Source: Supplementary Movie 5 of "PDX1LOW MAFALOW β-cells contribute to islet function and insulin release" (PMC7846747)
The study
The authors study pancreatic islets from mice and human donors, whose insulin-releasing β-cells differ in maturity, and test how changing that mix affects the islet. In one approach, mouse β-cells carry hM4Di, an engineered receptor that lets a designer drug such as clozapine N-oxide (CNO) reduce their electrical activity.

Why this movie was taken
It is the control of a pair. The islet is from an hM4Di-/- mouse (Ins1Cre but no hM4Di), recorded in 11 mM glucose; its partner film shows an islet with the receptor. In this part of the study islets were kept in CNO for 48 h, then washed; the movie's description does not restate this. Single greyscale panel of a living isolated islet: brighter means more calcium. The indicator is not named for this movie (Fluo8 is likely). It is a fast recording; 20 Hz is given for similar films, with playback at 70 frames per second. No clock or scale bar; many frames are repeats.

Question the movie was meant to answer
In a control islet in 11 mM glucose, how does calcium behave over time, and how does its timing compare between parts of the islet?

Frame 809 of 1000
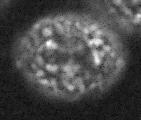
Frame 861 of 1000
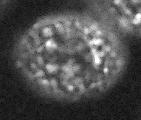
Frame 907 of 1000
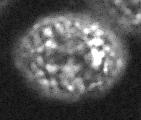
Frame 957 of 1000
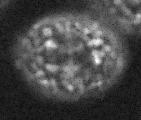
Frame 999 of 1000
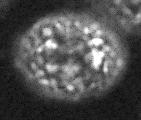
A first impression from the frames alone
In the thirteenth burst the initiating cells fire early and the rest of the islet waits for its usual time. Seen: the deeper end brightens at 895-899. The rest of the flank joins at 903-905 and the far side at about 907. The flank was saturated at 829, so the deeper end fired again after about 66-70 frames, whereas the far side kept a 77-frame interval. In the fourteenth burst the deeper end (977) is only about three frames ahead. The starting site was therefore off schedule while its followers stayed on schedule. Inference: the focus may trigger a burst only once the remaining beta-cells have recovered, so recovery of the followers would gate the islet period. Weak drive from the focus or a brief local block of gap-junctional spread could give the same delay. This rests on one event, and clipping hides the true onset in the brightest cells.

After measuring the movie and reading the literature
A small islet patch fires early, once
In one of thirteen timed calcium bursts in a mouse islet, a small patch of cells switched on about ten film frames before the far side, which then fired at its usual interval; whether the rest was still recovering, kept its own rhythm or was merely hard to recruit cannot be told from one event.

The tests that would settle cause, firing the patch at chosen phases or collecting many early-patch bursts, cannot be run. Cause is untested.

Beta-cells are electrically coupled, so a burst normally sweeps the whole islet. Here thirteen burst onsets could be timed, about 76 frames apart. In twelve, a patch at the deep end of the right flank switches on at most 3.3 frames before the far half. In burst 13 it leads by 9.7. It lights at 897 and is bright by 899-903; the flank follows at 903.0 and the far half at 906.8. Unsaturated pixels, absence of drift and noise resampling all uphold this. The far side kept an ordinary interval of 76.9 frames. So the observation is real, in 1 of 13 bursts of one islet.

Two parts of the description need narrowing. The patch is not the regular initiator: it clearly leads the flank in only 2 of 13 bursts, and the flank is earlier in 8. And the rest did not simply wait. Spread to the right and upward had begun by 899, while tissue to the left stayed nearly dark until 905-907. Small early sites also precede other bursts, though burst 13 has the most.

Was the rest of the islet still recovering? The evidence is divided. The earlier the patch fired after the previous far onset, the longer the lag: rho -0.70, or -0.61 (p 0.047) without burst 13. But the two quantities share a measurement, a far side on its own clock gives similar values, and allowing for burst number reduces the correlations to -0.24 and -0.17. Bursts 6 and 12 had nearly the same rest as burst 13 yet lags near 2 frames, although there the flank fired with the patch. A recovery gate is possible but not shown.

The likeliest account is an early start within the leading flank that recruited its neighbours slowly. An independent rhythm of the flank fits nearly as well.

In Movie 1, the only suitable other film, no multi-cell patch led in 4 bursts, but in 2 of 4 a single cell lit 13-20 frames early without recruiting neighbours.

The paper cites this movie only for coordinated activity; Fig. 7 gives connectivity and hubs, not onset order. Confined starts whose reach depends on neighbours are published (PMC5743929), as is modelled control of frequency by late cells (PMC8118513). What is left is one well-measured example of a known kind.

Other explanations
1. Own clock of the flank and far side, about 28%. For: ordinary intervals (75.4, 76.9). A simulation in which the far side keeps its observed intervals regardless of lag gives a phase-lag correlation of median -0.51 (5-95%: -0.79 to -0.14); the observed -0.70 lies inside. Against: continuous outward growth.

2. Recovery of followers gates the burst (first reader), about 18%. For: patch onset counted from the previous far onset correlates with lag, rho -0.70, p 0.011 (12 intervals), and -0.61, p 0.047 without burst 13; burst 13 has the shortest value, 67.1. Against: both quantities share the patch onset, so a negative value is built in, and the observed values lie inside the own-clock simulation; allowing for burst number they fall to -0.24 and -0.17. By silence since the previous far burst end, rho is -0.52, p 0.08, and -0.37, p 0.26 without burst 13. Bursts 6 and 12 had nearly equal silence (51.4, 52.4 against 50.8) but lags of 1.8 and 2.3 against 9.8. Those two are imperfect tests, because the flank fired with the patch.

3. Change of origin outside the imaged plane, about 6%. One plane only; origin differs between bursts.

4. Trigger by the elongated cell, about 2%. It rises at 891-895, before the patch, but is active before other bursts without an early patch.

5. Artefact, about 1%. Unsaturated pixels, no drift, no neighbouring-islet onset near 897.

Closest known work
Nearest opened: PMC5743929. Calcium waves start in confined excitable regions and their reach depends on the metabolic state of surrounding cells and local connectivity. Left as new: only one example, in a regularly bursting isolated islet at constant glucose, where a confined start was followed by an islet-wide burst at the usual interval.
- PMC8118513 (opened): in simulation early-phase cells do not set islet frequency; removing late-phase cells changes it. Nearest to the first reader's idea; no early-focus event.
- PMC3554663 (opened): local rises are not efficiently communicated until most cells are metabolically activated; concerns first glucose activation.
- PMC11820133 (opened): leading cells change between oscillations; slow oscillations in 3D.
- PMC10027448 (opened): wave initiators are less stable than hubs; slices.
- PMC6624746 (opened): heterogeneous wave sizes, delayed activation after glucose.
- PMC3855743 and PMC10803032 (opened): voltage before calcium waves; intrinsic dynamics in networks. No such event found in the passages read.

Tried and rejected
- Clipping, repeats, drift: rejected.
- Neighbouring islet: onsets 29, 107, 185, 263, 347, 441, 545, 685, 841 do not fit burst 13; its light does contaminate the upper-right edge before burst 7.
- Saturated flank ROIs in a check gave unreliable onset order; replaced in checks.
- My first version placed the delay at one sharp border about 10 px out. Withdrawn: a check shows early graded spread to the right and upward, and a hold mainly to the left.
- My first version said Movie 1 shows nothing similar. Narrowed: single early cells in 2 of 4 bursts.
- My first version called the recovery gate unsupported from matched bursts alone. Softened: the nominal phase-lag correlation goes the gate's way, though drift and the shared onset can produce it.

